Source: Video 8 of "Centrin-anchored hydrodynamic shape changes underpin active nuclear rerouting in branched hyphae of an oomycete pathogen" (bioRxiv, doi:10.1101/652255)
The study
The authors film fluorescently labelled nuclei in the oomycete Phytophthora palmivora, whose hyphae have no cross-walls and contain many nuclei, during plant infection and in culture, to learn how nuclei move and are distributed.

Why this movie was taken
It is the drug test, with its control. Benomyl inhibits microtubule polymerization. Mycelium of the transgenic strain LILI-td-NT on V8 agar plates was filmed by confocal microscopy with DMSO only (mock, Video 8A) or with 10 mg/L benomyl (Video 8B). Red: cytoplasmic tdTomato, filling the hyphae. Cyan: nuclear-localized mTFP1, marking nuclei; they can look whitish over bright red. A title card names Video 8A, DMSO; the benomyl part appears to follow in the same file, so the clock probably restarts and the field changes. Frames are 12.8 s (8A) or 13 s (8B) apart; the last printed time is 234 s. The scale bar in the last frame is labelled 50 µm (the written legend says 20 µm).

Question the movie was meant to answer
Does benomyl change how nuclei move, their shape or their distribution in hyphae, compared with the mock treatment?

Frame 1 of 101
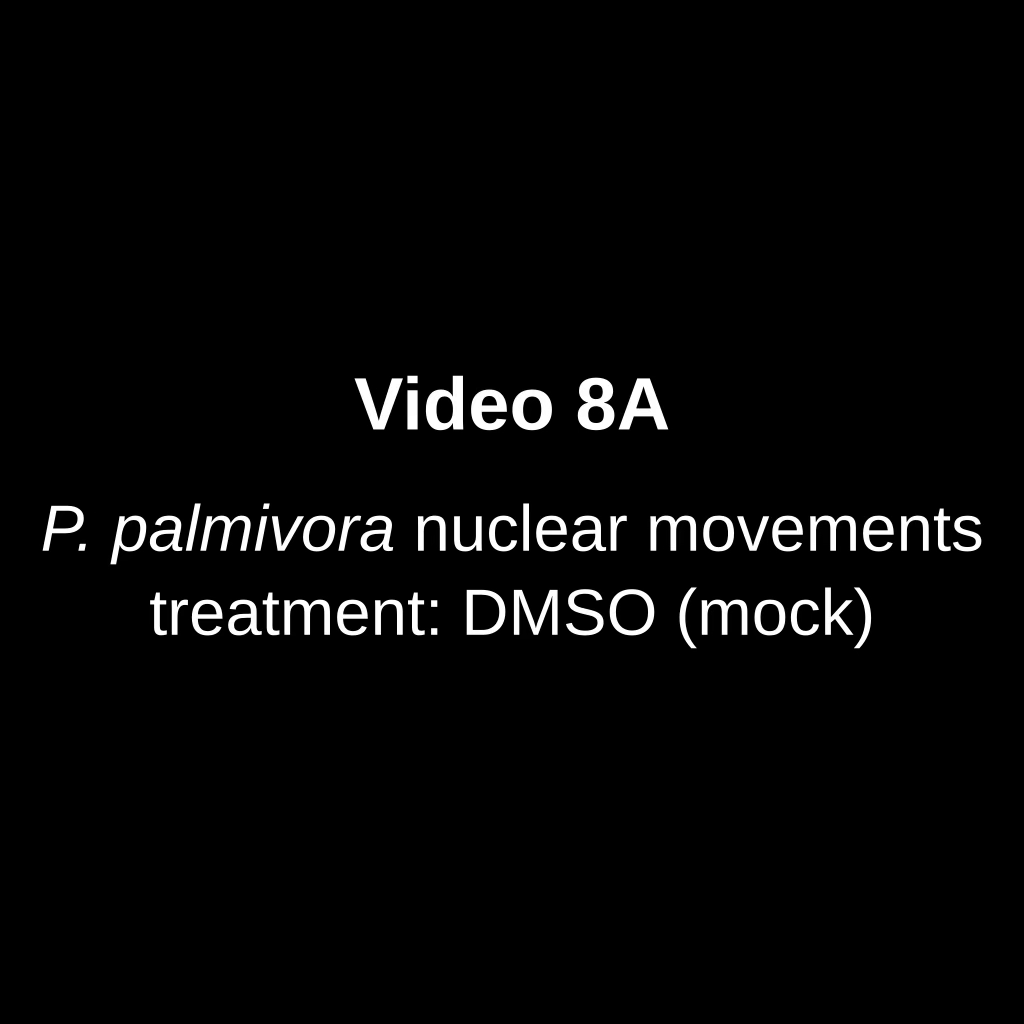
Phytophthora palmivora grows as coenocytic hyphae: each filament is one continuous, wall-bound tube of cytoplasm without cross-walls, shared by many nuclei. Because new wall and membrane are added at the tips, the nuclei must be spread along a lengthening, branching tube so that every region has genomes to supply it. In other filamentous organisms, nuclei travel in two main ways: passively, carried by bulk cytoplasmic flow driven by pressure differences, and actively, pulled or anchored through microtubules and motors such as dynein, with actin contributing in some cases. Nuclei dragged by flow or pulled from one end may also stretch, so their shape hints at the forces on them.

In this strain, tdTomato fills the cytoplasm and mTFP1 accumulates in nuclei, so nuclear position and shape can be read against the surrounding hypha. Benomyl, which blocks microtubule polymerization, will test how much of the movement, shape and spacing depends on microtubules; flow-driven transport might persist without them.

No hyphae are visible yet: this card only announces the DMSO mock, in which microtubules should be intact apart from any solvent effect. It therefore sets the baseline for the comparison but says nothing yet about how the nuclei behave.

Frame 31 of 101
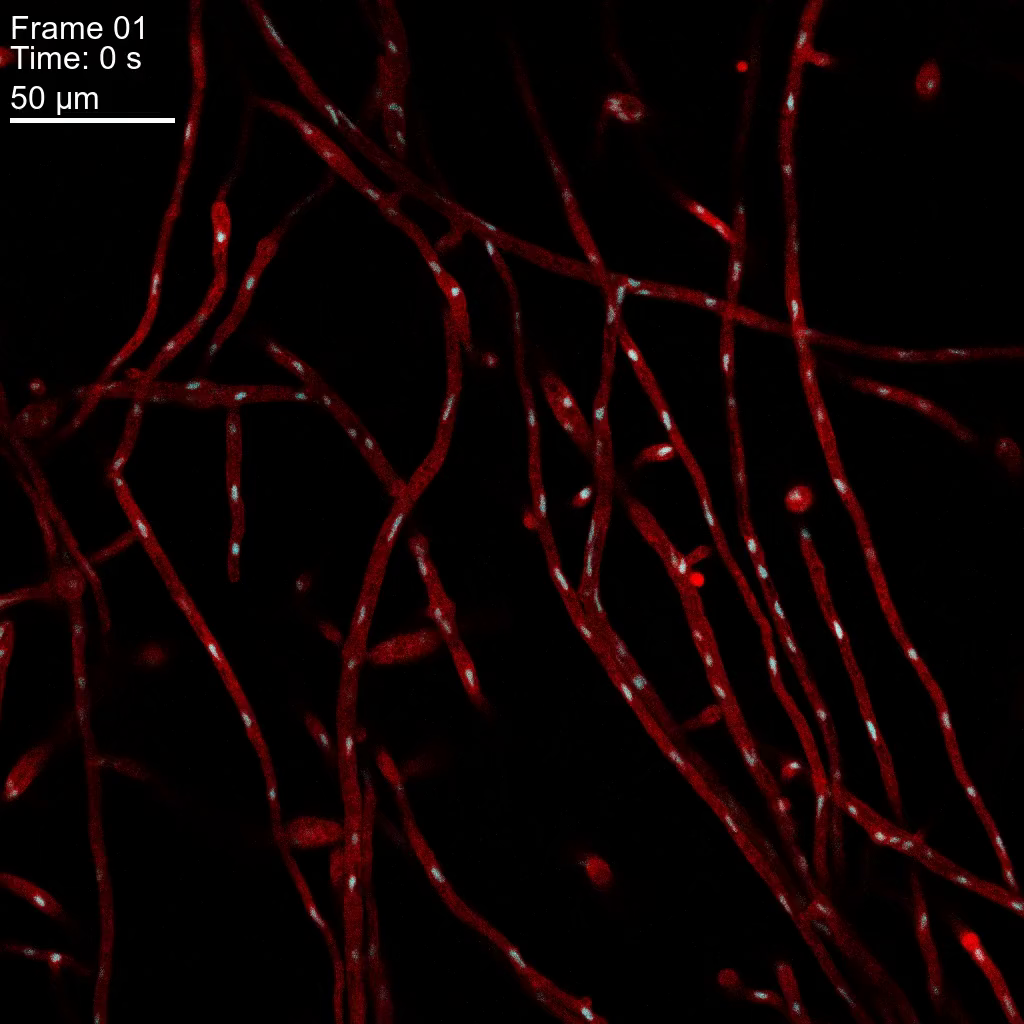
With microtubules presumably intact, the mock-treated mycelium keeps nuclei dispersed through nearly every hypha in view, including side branches. Cytoplasmic tdTomato fills the tubes continuously, while mTFP1-marked nuclei lie mostly in single file, separated by nucleus-free cytoplasm, with some close pairs. Spacing is therefore irregular but rarely clumped, so genomes are shared out along the coenocyte.

Many nuclei are spindle-shaped and lie along the hyphal axis; about a quarter are more than 2.5 times longer than wide. A few are drawn into thin rods, notably where an arm of the crossing hypha bends down and meets a neighbouring hypha, although two nuclei end to end could look similar. A darker seam below that meeting point suggests that two tubes run side by side there rather than merging into one trunk. Rounder nuclei also occur in the same mycelium. This variety suggests that forces differ locally: microtubule-linked motors may pull on some nuclei, or flow and squeezing in a narrow tube may stretch them. Shape alone cannot separate these.

This is time zero of the mock, so it shows no movement yet; it sets the baseline of shape and spacing for judging benomyl.

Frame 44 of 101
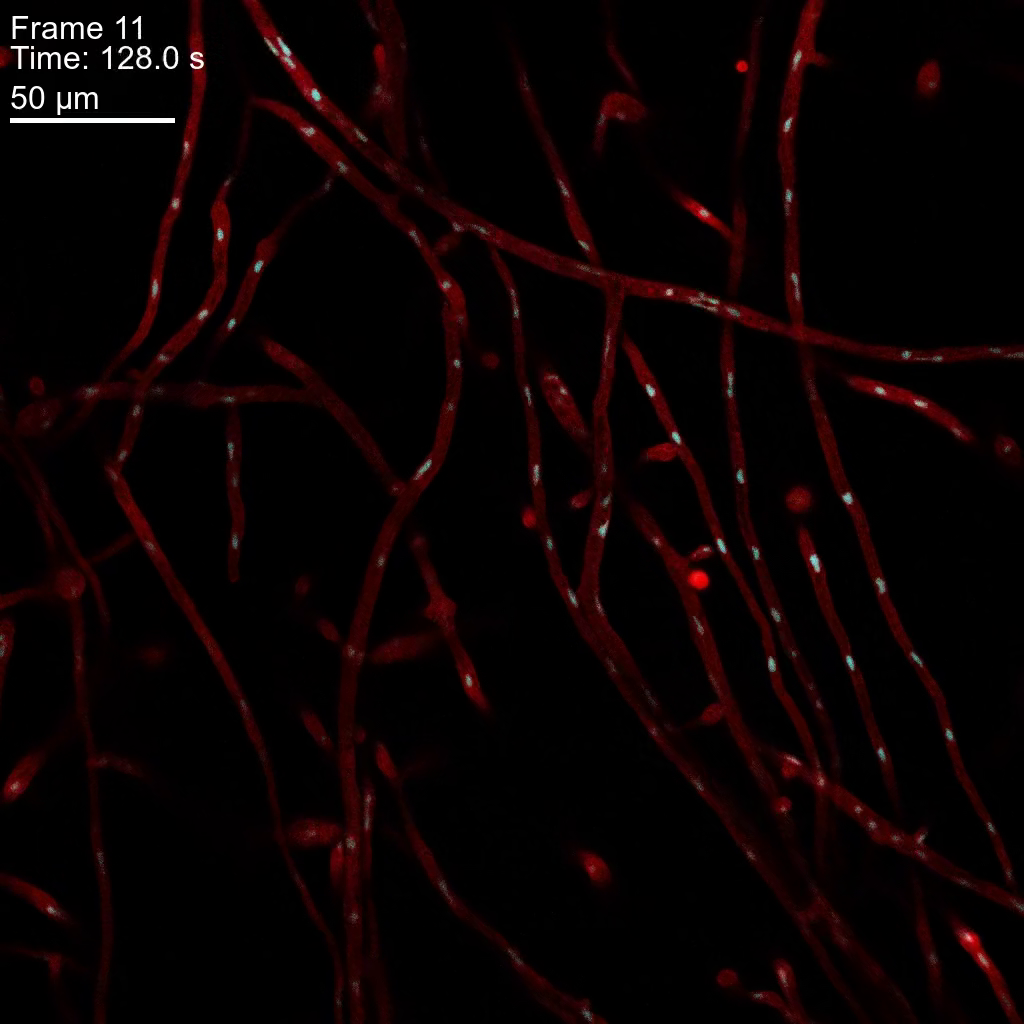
The mock-treated coenocyte keeps shuttling nuclei through stationary tubes, and each hypha does so at its own pace. The hypha alongside the arm carries its whole file one way at about 0.3 µm/s, keeping the spacing, as bulk flow would. Others are slower: in one hypha ending beside the parallel bundle, three nuclei barely advance at first, then shift about 10 µm together, and a nucleus in a swollen segment stays put.

Not every nucleus goes with its stream. In the tube continuing from the arm, a rod about 13 µm long and roughly seven times longer than wide creeps only about 8 µm between 26 and 102 s, while nuclei beside it in the neighbouring tube move nearly three times faster. Where the arm leaves the crossing hypha, nuclei linger for up to 100 s, and at 102 s one, or two end to end, bends around the corner over about 20 µm. Stretching therefore goes with being held or pulled as well as with passage. Microtubule motors could provide that grip, but so could wall contact.

A nucleus at the base of a short side branch enters it by 38 s, and a second appears to follow by about 90 s, supplying it with genomes.

Nuclei on the opposite side fade faster than the cytoplasm around them, probably from bleaching plus slight focal drift, so those hyphae cannot be called emptied.

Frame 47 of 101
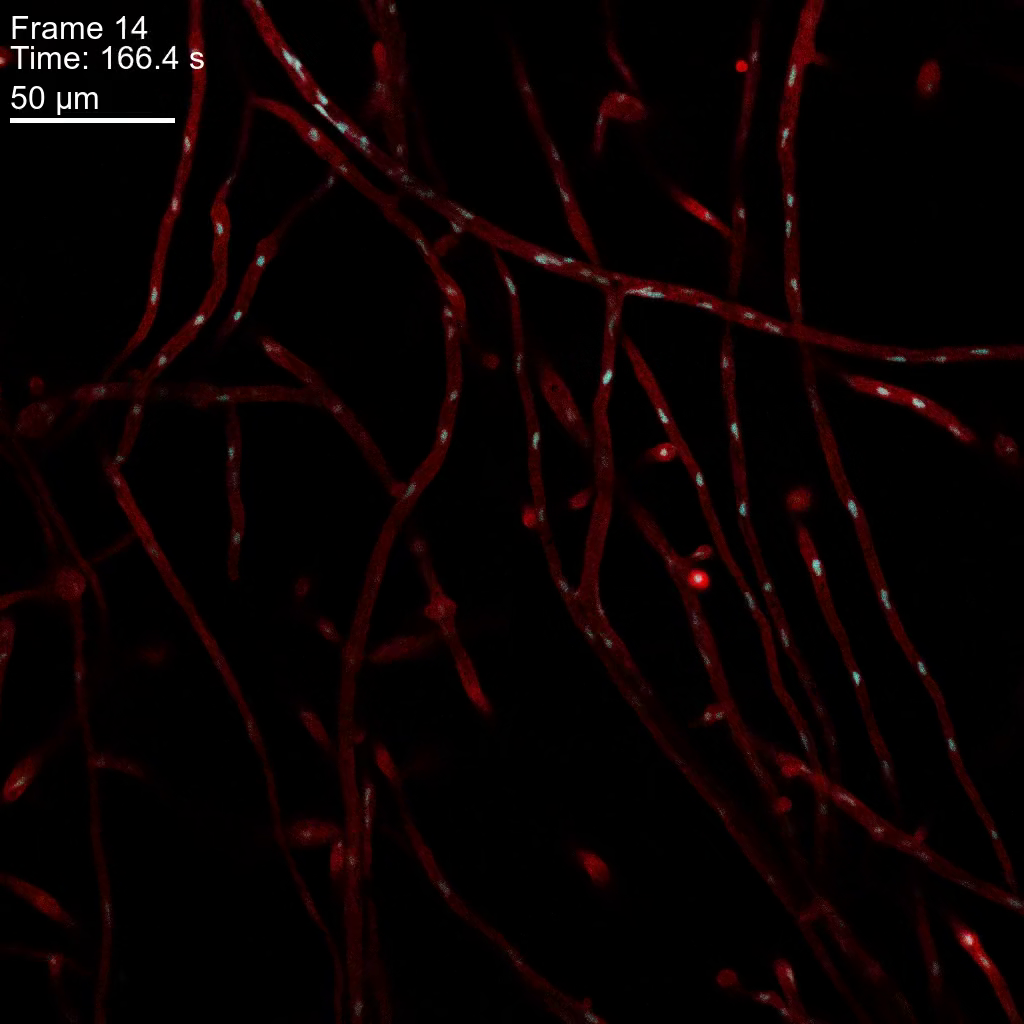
In the mock-treated crossing hypha, nuclei now travel in opposite directions within one tube. A tangle of stretched nuclei beyond the junction runs back toward it by about 18 µm in 38 s (near 0.5 µm/s), at the end with a thin tip leading, while compact nuclei move the other way. One bulk flow cannot easily carry both, so probably some nuclei are pulled, as microtubule motors could do; flow that differs across the tube remains possible. Upstream, a dense group of nuclei, often side by side, approaches the junction, so traffic also comes in pulses.

The arm itself passes nuclei in fast bursts. Two probably run about 20 µm to the meeting point with the neighbouring hypha within one 12.8 s interval (over 1 µm/s), and at least one continues beyond it. The arm is left nearly free of bright nuclei until another appears near its upper end by 166 s, apparently from the crossing hypha.

In the parallel hyphae, nuclei travel the same way at different rates, about 3 µm in one and 10 µm in another over 38 s. In a third, displacement rises along the file from roughly 9 to 25 µm, widening the spacing. Flow accelerating where the tube narrows could do this, but so could uneven motor pulling. The tubes themselves do not shift, so this is not drift of the sample.

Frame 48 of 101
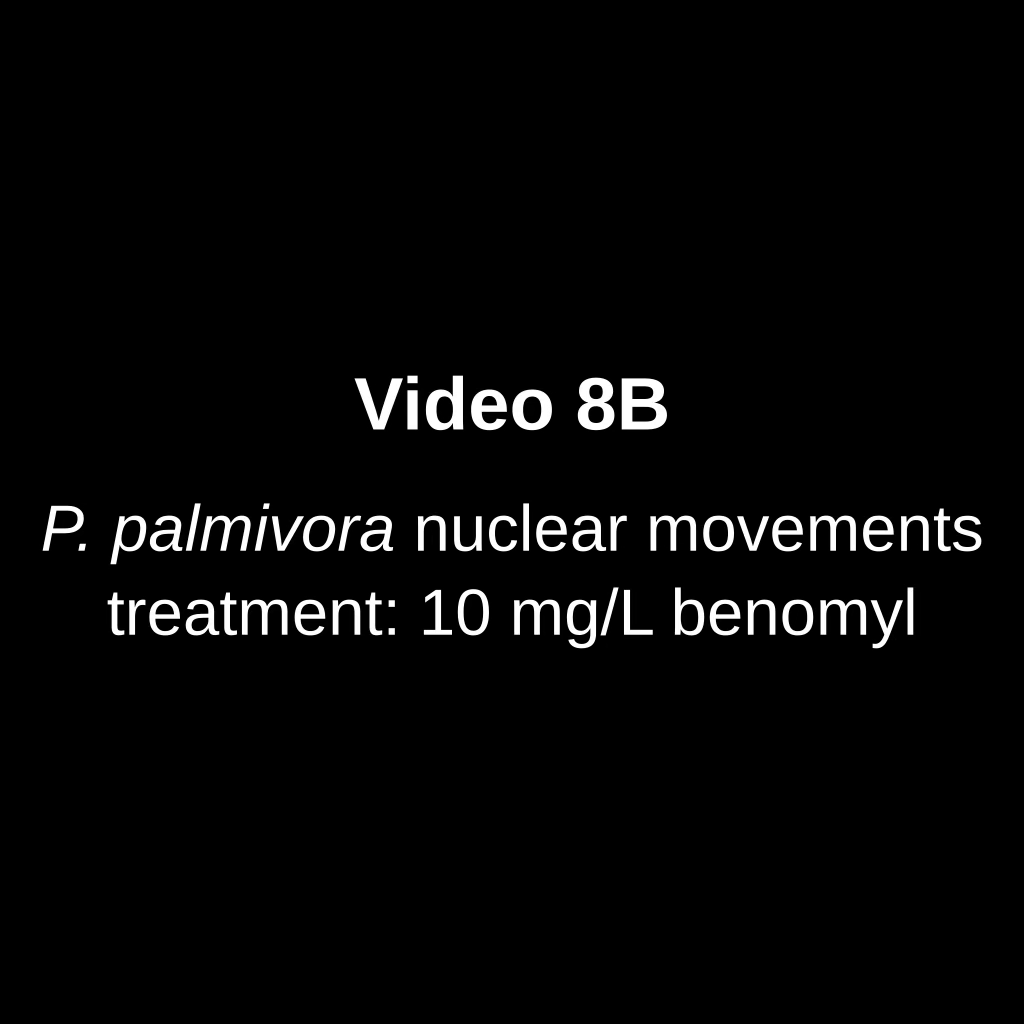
No hyphae are visible, so the mycelium's response to benomyl is still unknown. The mock run has ended at 166 s, with nuclei dispersed, often elongated, and moving at hypha-specific rates that include fast bursts.

Benomyl breaks down to carbendazim, which binds β-tubulin and blocks microtubule assembly. If microtubules pull or anchor nuclei, losing them should leave nuclei rounder, slower or drifting into clumps. If bulk flow carries them, the bursts and shared motion could persist, perhaps with less regular spacing because nothing holds nuclei against the stream. A mixed result, with movement kept but shape or spacing altered, would mean that the two jobs are separable.

One caution comes from other work: oomycetes are generally much less sensitive to benomyl than many fungi, and it is even added to some *Phytophthora*-selective media. Without labelled microtubules, an absent effect would not prove that microtubules are dispensable. The treated mycelium will also be a different field, so only general behaviour can be compared.

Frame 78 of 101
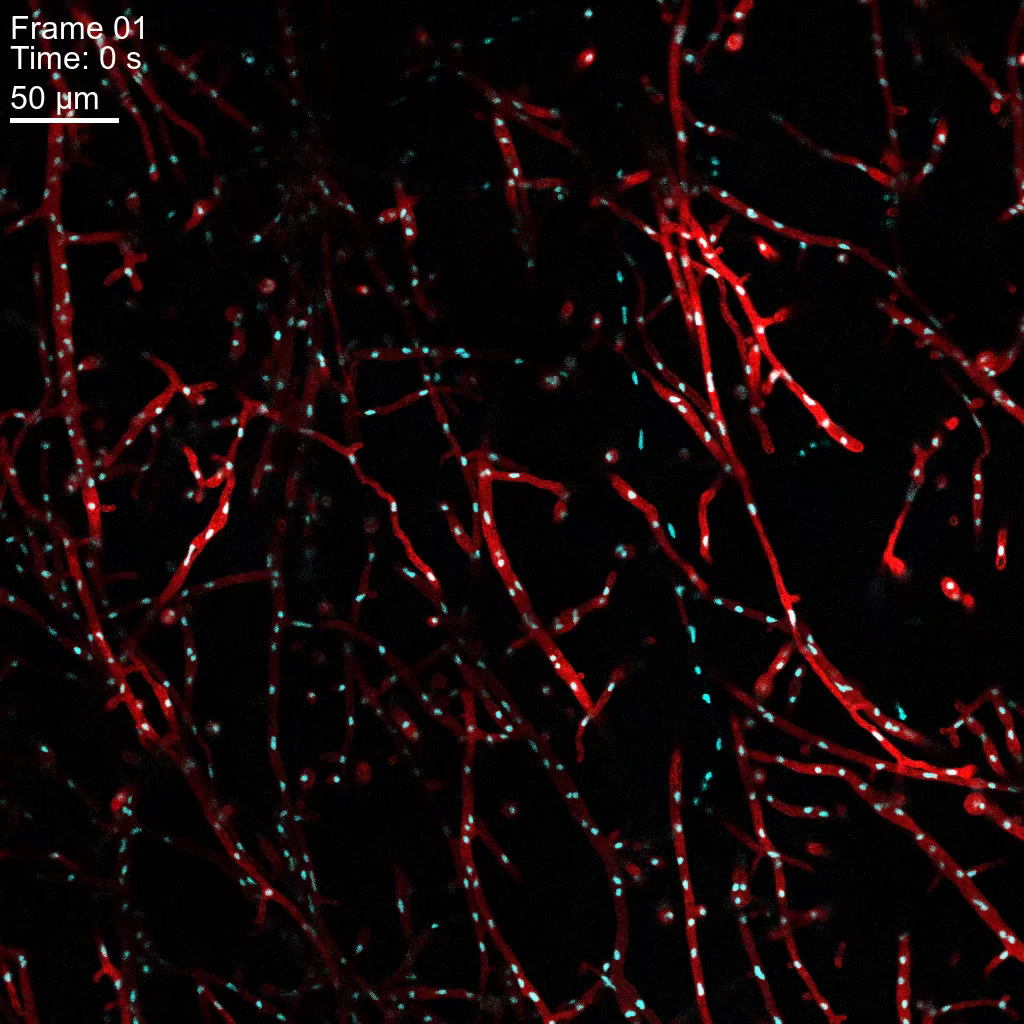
Under benomyl, the mycelium still has nuclei spread along nearly all its hyphae, mostly in single file with uneven gaps and some close pairs; a few wide, weakly tdTomato-labelled trunks carry nuclei several abreast. Genomes have not collapsed into large clumps, so either dispersal does not need intact microtubules or the drug has not fully removed them.

Most nuclei are short ovals or nearly round, even in narrow hyphae, and the thin rods of the mock are scarce: about 4% are more than 2.5 times longer than wide, against about a fifth of mock nuclei compared at the same magnification. That would fit weaker stretching, from lost microtubule pulling or slower flow, but some nuclei remain elongated along the axis. Clear examples lie in a file with almost no cytoplasmic tdTomato, perhaps an ageing hypha that has lost the reporter.

Many hyphae bear short, knobby side branches, and one nucleus sits within about 10 µm of a blunt tip. Disturbed polar growth could explain this, although field or colony age could too. This is time zero for the treated mycelium, so whether nuclei move remains open.

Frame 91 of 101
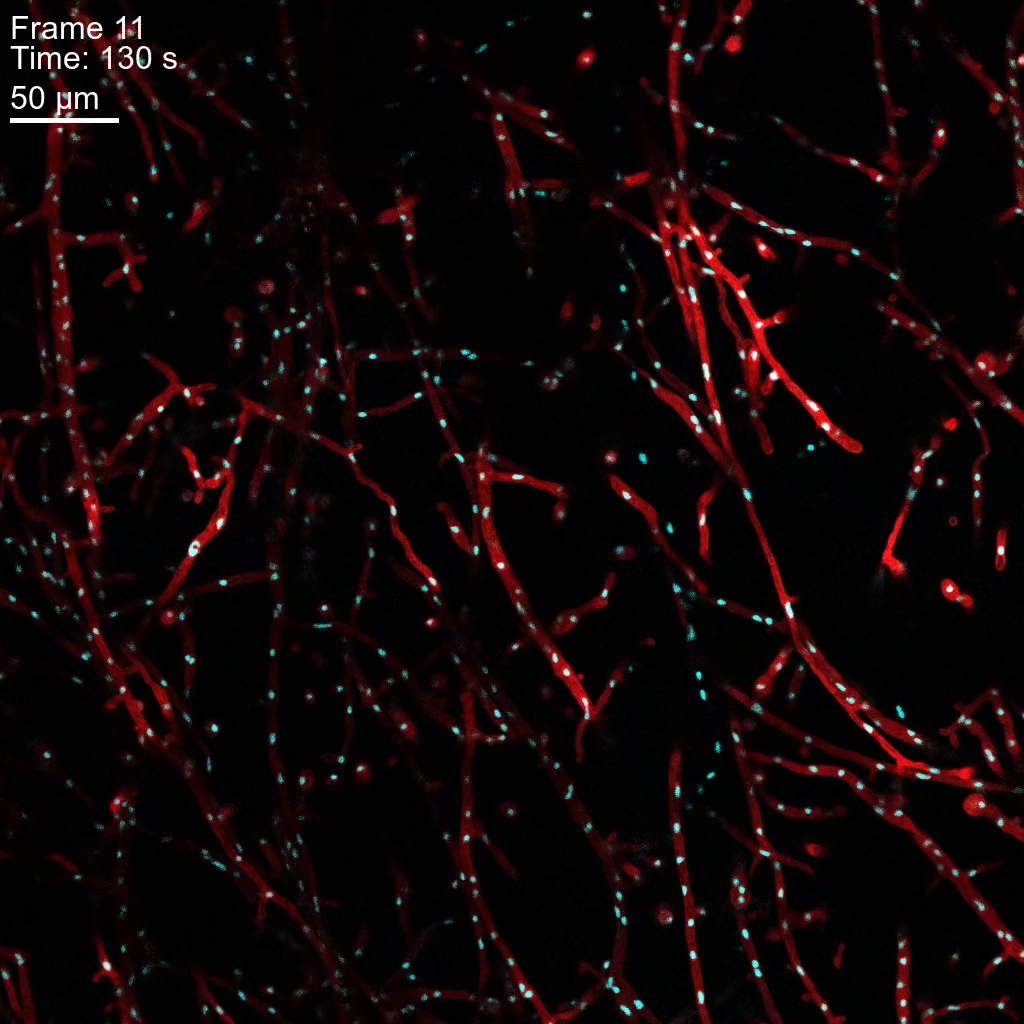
Under benomyl, most nuclei barely move, yet a few trunk hyphae still stream them fast. In a trunk at one edge of the field, and in a trunk and a connecting hypha near a corner, mostly oval nuclei travel tens of micrometres one way at roughly 0.35 to 0.65 µm/s, some several abreast and at different speeds. Transport of this kind does not need stretched nuclei and looks like bulk flow, so the drug leaves it at least partly intact.

Elsewhere movement is short and local. In the file lacking cytoplasmic tdTomato, a nucleus slides about 7 µm in the first 65 s, then nearly stops; as it slows, it shortens from a rod about 10 µm long to a 6 µm oval, while some others along the file barely move. A nucleus in a side hypha advances about 9 µm toward the junction with the bright main hypha, closing up on its neighbour. In the main hypha, nuclei shift by up to about 10 µm in either direction, far more than the sample drift of about 0.5 µm.

Actin, surviving microtubules or small local flows could drive these shifts; fewer microtubule-based pulls could explain why most nuclei are slow and oval. The blunt tip shows no visible advance, so growth-driven flow there is probably weak.

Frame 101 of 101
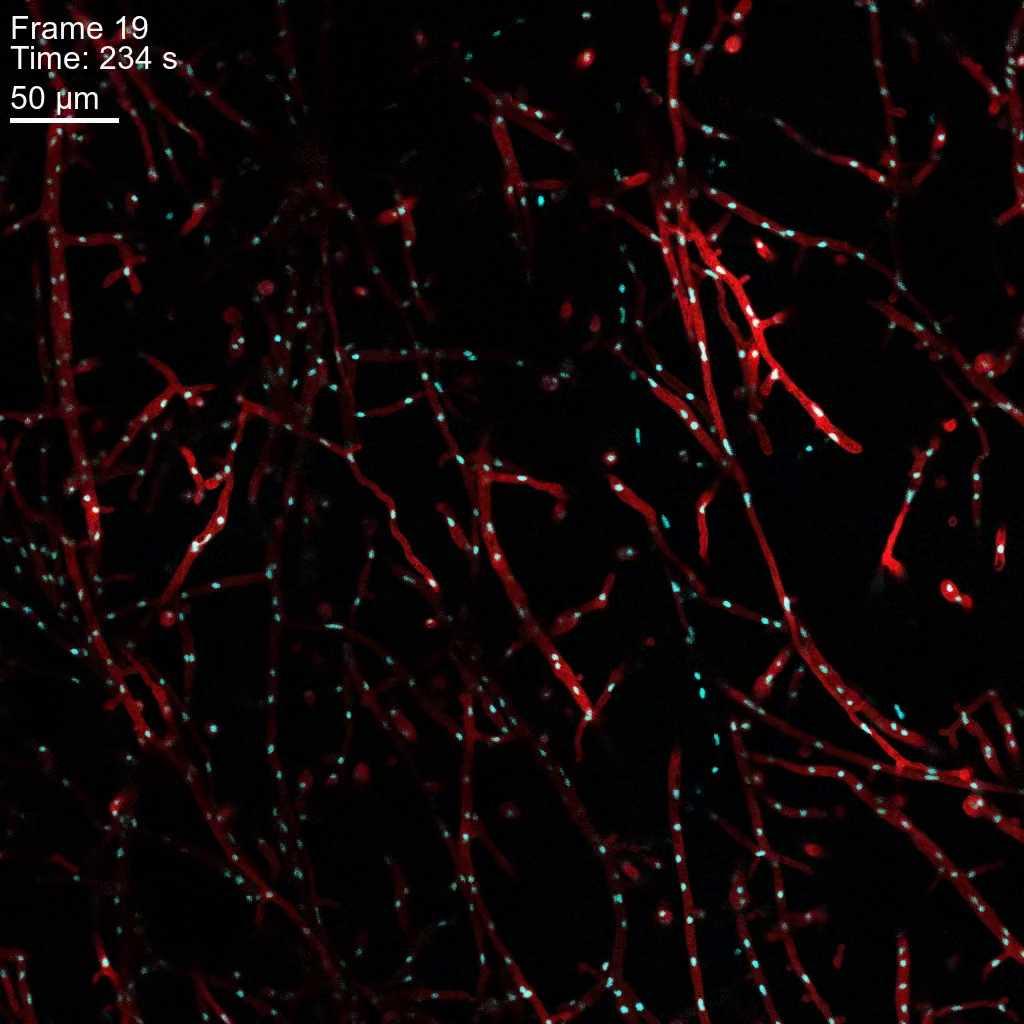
Under benomyl, a nucleus reverses and stretches again. The one in the pale file that had rounded up now runs back about 9 µm between 130 and 195 s, passing its starting point, and lengthens from 6 µm to a rod above 9 µm within the first 26 s. A neighbour in the same file had drifted the same way and also turns back, but about 50 s later, and a nucleus between them hardly moves. Flow common to the whole file would hardly do this, so probably each is pulled separately, by surviving microtubules or actin. The drug has therefore made such movement rare, not abolished it.

The trunk streams also continue to the end, still carrying mostly oval nuclei; in one trunk a rod-shaped nucleus stays nearly fixed as others pass. Elsewhere most nuclei barely shift, a close pair in the side hypha edges about 4 µm toward the junction, and the blunt tip does not advance.

Overall, the treated mycelium keeps dispersal and some bulk-flow-like transport, but has rounder, slower nuclei: among those I could track, the median net speed is about 0.015 µm/s against 0.06 µm/s in the mock. That probably reflects lost microtubule-based pulling, although one field per treatment, no growth measurement and no microtubule marker leave weaker flow or different colony age possible.

